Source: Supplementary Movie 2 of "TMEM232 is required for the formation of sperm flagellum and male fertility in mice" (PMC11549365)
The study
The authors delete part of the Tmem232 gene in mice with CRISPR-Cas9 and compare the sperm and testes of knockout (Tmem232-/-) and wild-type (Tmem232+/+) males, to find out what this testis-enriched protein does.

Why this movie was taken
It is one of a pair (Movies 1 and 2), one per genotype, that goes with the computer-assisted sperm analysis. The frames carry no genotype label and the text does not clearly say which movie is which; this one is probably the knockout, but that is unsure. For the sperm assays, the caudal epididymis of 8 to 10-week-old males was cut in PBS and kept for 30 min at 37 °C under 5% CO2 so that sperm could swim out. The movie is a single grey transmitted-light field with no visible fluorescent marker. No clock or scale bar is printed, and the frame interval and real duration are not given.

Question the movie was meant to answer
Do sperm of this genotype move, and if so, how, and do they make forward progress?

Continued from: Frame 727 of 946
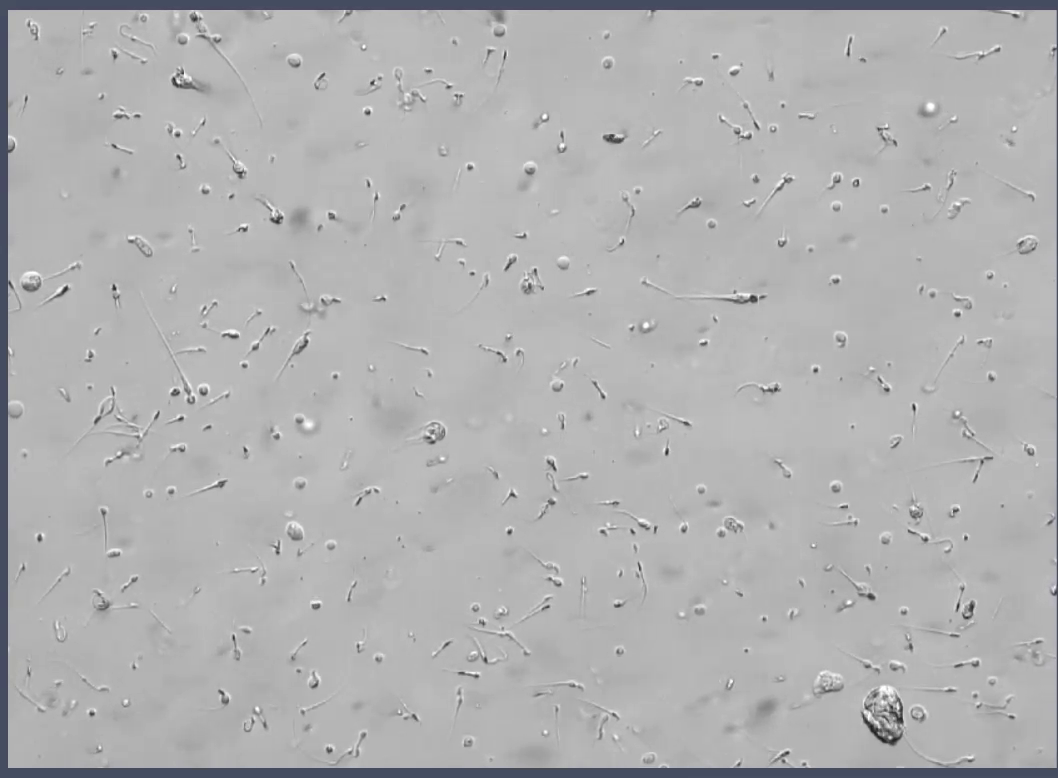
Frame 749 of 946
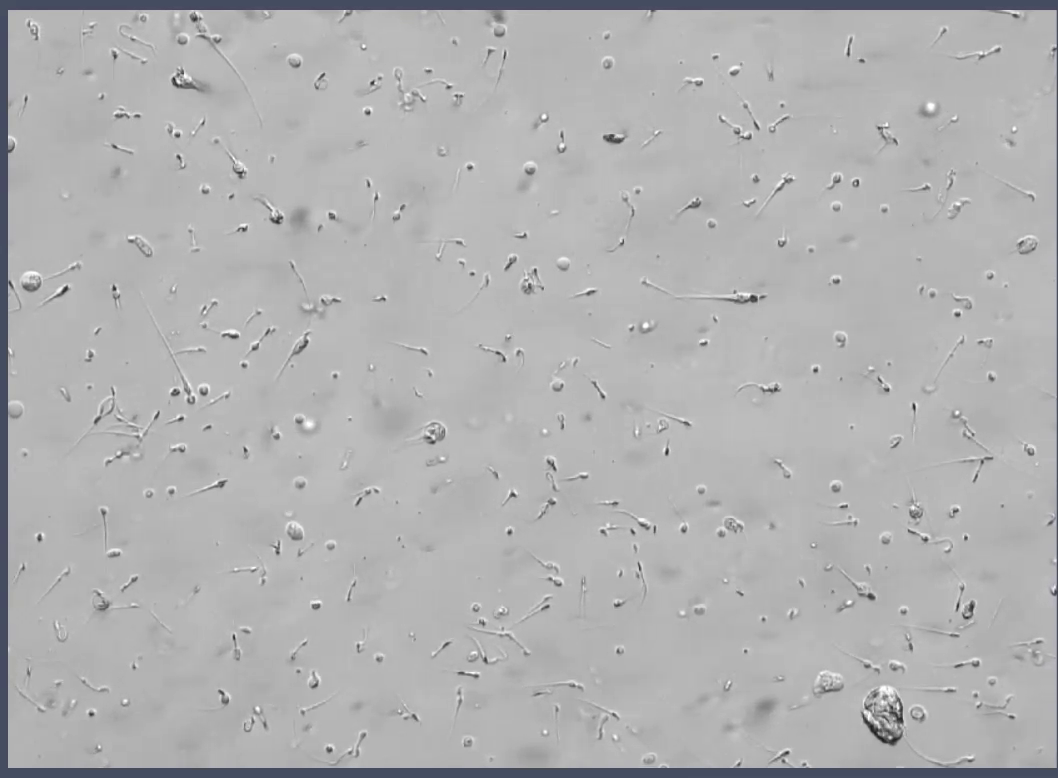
The swimmer reaches a round body beside a straight-tailed sperm, while the rest of the population stays still. It has come from the open space toward the upper right at an unchanged pace, advancing about a quarter of a sperm length. Its front now touches or overlies the round body and its long fine tail trails back along the way it came. Its neighbours keep their places and the suspended bodies hardly move, so this is dynein-driven swimming, not a loose cell drifting into contact.

The bent-tailed cell near the right edge keeps nearly the same angle, so its slow pivot has not become a beat. In the centre, free-standing and clustered sperm alike hold their heads and flagellar curves, which again points to inactive flagella rather than crowding as the limit on movement. The anchored sperm in the far lower corner continues to flick in place.

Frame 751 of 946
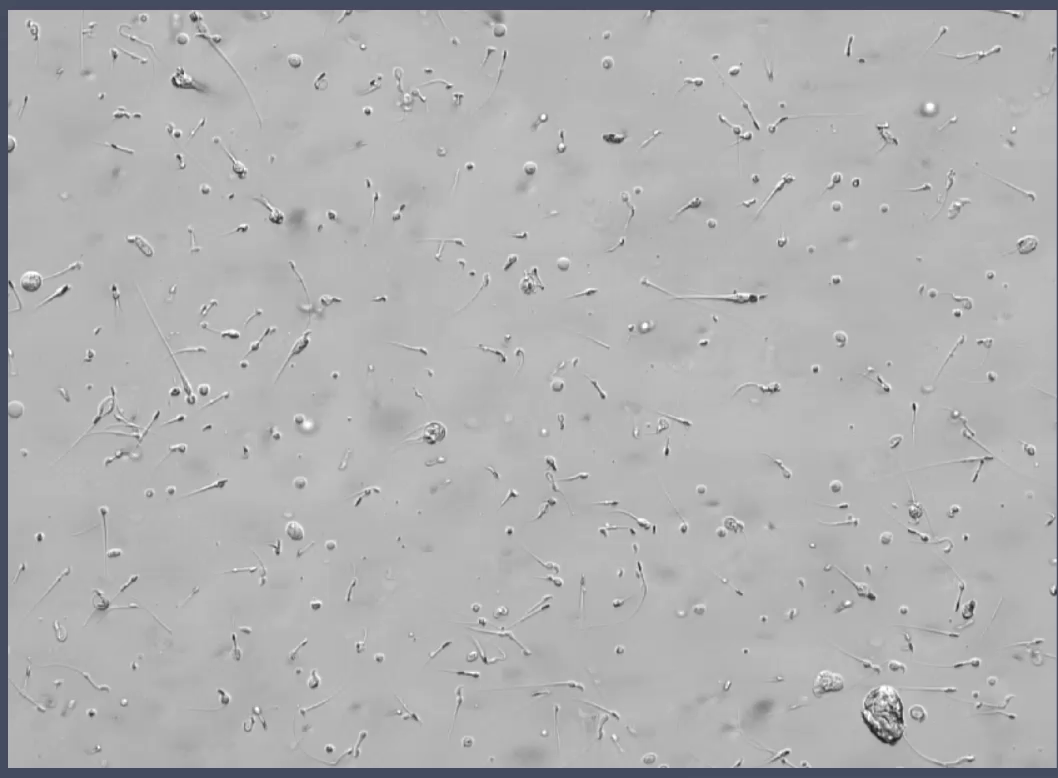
No sperm moves visibly over these two frames: heads stay where they were in the centre and elsewhere, and the swimmer has time for only a tiny step. Fine distal tails reappear on many separate cells at once, including several in the lower left. Independent flagella would not lengthen together, so this is another refresh of the compressed video.

The restored tails are mostly straight or gently curved, a shape that fits axonemes holding a fixed bend, although one refreshed picture cannot itself show stillness. Even with the fine detail back, several sperm stay folded, looped or without a visible principal piece, so part of the abnormal form is probably real.

The bent-tailed cell near the right edge keeps the same angle through the refresh, so its slow pivot was a real turning of the cell, not lost detail.

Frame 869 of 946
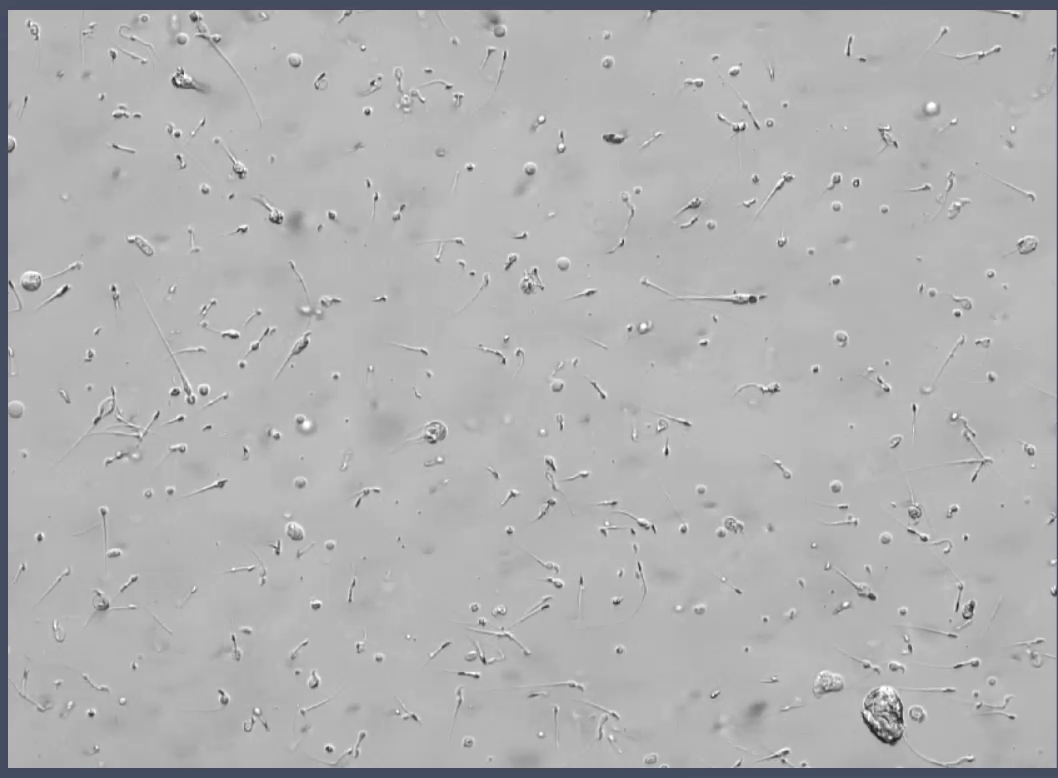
The swimmer crosses from the upper right toward the centre while almost every other sperm stays immotile. It works its way round the round body, passes under the neighbouring small cluster, swims across open fluid and slides by a settled sperm, and is the short cell now lying just beyond it. It covers about one and a third sperm lengths, swinging from side to side and turning to its own left throughout. Contact with other cells slows it little, so its flagellum develops enough thrust to push past obstacles. After it has passed, one rounded member of the cluster is pulled against its neighbour, which changes the cluster's outline; the trailing tail probably dragged it.

In the centre, heads and bent flagella hold their places. One upright sperm's head darkens without travelling, probably from a roll or slight focus change, and a few small loose bodies creep by less than a cell length. These fit passive motion past inactive axonemes, leaving the cause of that inactivity unresolved. The anchored sperm in the far lower corner still flicks.

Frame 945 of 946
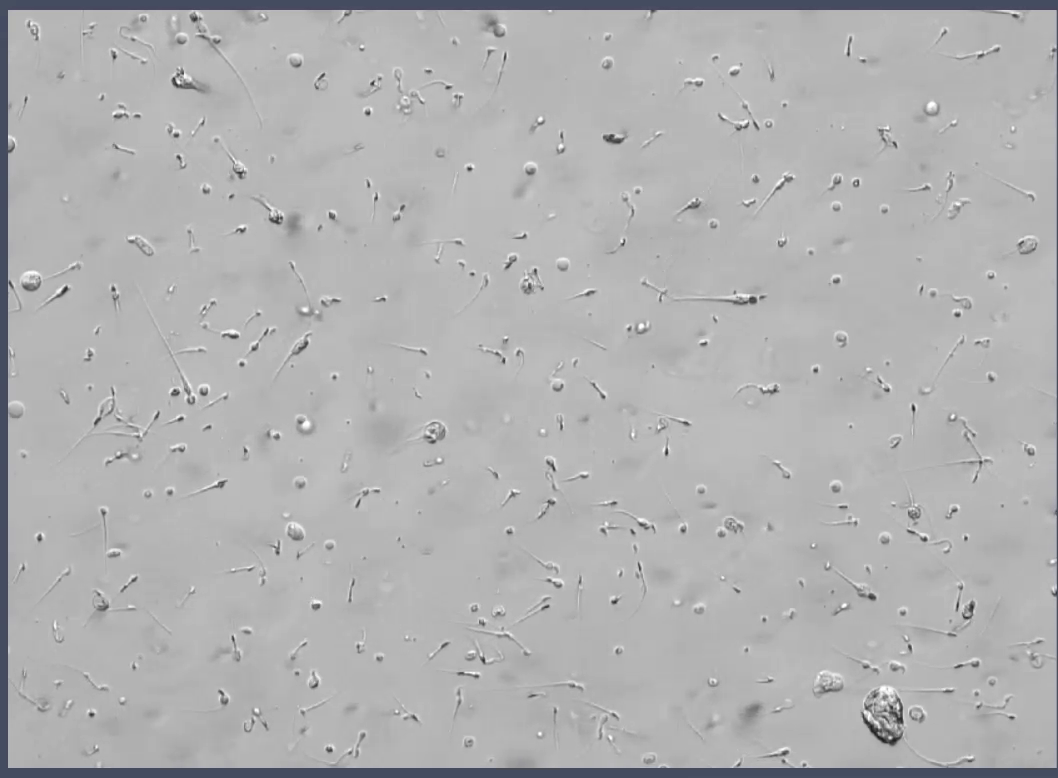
The movie ends with one sperm still swimming through a population that is almost all immotile. The swimmer leaves the settled sperm it had just passed, advances about two-thirds of a sperm length with the same side-to-side swing, and finally pushes its head across the tail of another settled cell, slowing a little there. That sperm and the round bodies around it keep their places. Its route can be followed without a break from the edge of the field, so it swims continuously; nothing suggests stops and restarts or a cell being carried.

In the centre, flagella hold their bends and heads stay put. A small body near the large clump shifts gradually and turns rounder, as passive drift and tumbling would produce. The anchored sperm in the far lower corner is still flicking.

Across the movie, very few sperm of this genotype move, but two runs of swimming show sustained forward progress. Many inactive cells keep long tails, so tail loss alone cannot explain the failure. A defective axoneme is plausible, but lack of ATP or activation, adhesion and death remain open without viability or reactivation tests; immotility alone does not prove the genotype.

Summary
A mouse sperm swims when axonemal dyneins, fuelled by ATP, slide microtubule doublets so that bends travel along the flagellum. Here that motor is silent in nearly every cell: from frame 1 to frame 945 heads stay in place and most long flagella hold the same curve. Three exceptions stand out among roughly 300 cells and bodies. One sperm swims past a folded cell from frame 1, covers about two sperm lengths and leaves the field by about frame 227. A sperm, the same one or another, enters near frame 485 and swims without a break to the end, nearly four sperm lengths in a straight line and more along its curved path. A third, held by its head, flicks its midpiece and tail throughout without travelling. The swimmers move at least 20 times faster than the suspended bodies drift, and the first goes against that drift. Many still cells carry long tails, some visible only after video refreshes (frames 251, 501, 751), while others are folded or looped. Inactivity could come from axoneme failure, lack of ATP or activating signals, adhesion or death.

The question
Largely yes. The movie shows that this population hardly moves: frames 1, 355, 607, 749 and 945 share the same settled heads with much the same tail curves. Movement is not absent, and the rare swimmers do make sustained forward progress, swinging from side to side about every 40 frames and curving to their own left. That swing need not be the flagellar beat, which may be faster than the frames resolve, and without a time scale no speed follows. The partner movie (Movie 1) looks very different: over 20 frames about 30% of its cells and bodies changed place or shape, against less than 1% here, and many of its tails beat vigorously, though its frame interval is also unknown. An earlier study of Tmem232 knockout sperm, prepared in the same way, found 7.7% motile and none progressive, against 82% motile in wild type (PMC10296807). The contrast supports this movie being the knockout, but two progressive runs do not match that report exactly and the frames carry no genotype label.

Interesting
First, a few flagella work while their neighbours are silent. The swimmers keep an even pace, push past other cells and seem to drag some of them, so the defect, if genetic, is not absolute in every axoneme. I am sure of the runs, not of why these cells escape. Electron microscopy of sorted motile and immotile sperm, with viability staining and demembranated reactivation with ATP, would help.

Second, the head-anchored sperm shows what adhesion alone looks like: a fixed head with a flicking tail. Most still cells lack that flicking, so their motors are probably off or dead, unless the whole tail is stuck. By contrast, the bent-tailed cell near the right edge rises slowly until about frame 237, then tilts steadily downward to the end; this looks like passive turning, with moderate confidence. A dynein inhibitor and high-speed imaging would test both.

Third, folded or looped sperm lie among many small round bodies, possibly shed cytoplasmic droplets or immature germ cells. In the earlier knockout study, 41% of sperm had hairpin-like midpieces and excess cytoplasm was retained (PMC10296807), so failed cytoplasm removal is a plausible cause. I am sure of the shapes, unsure of the bodies' identity. Membrane and DNA staining, and comparison of caput with cauda sperm in both genotypes, would help.

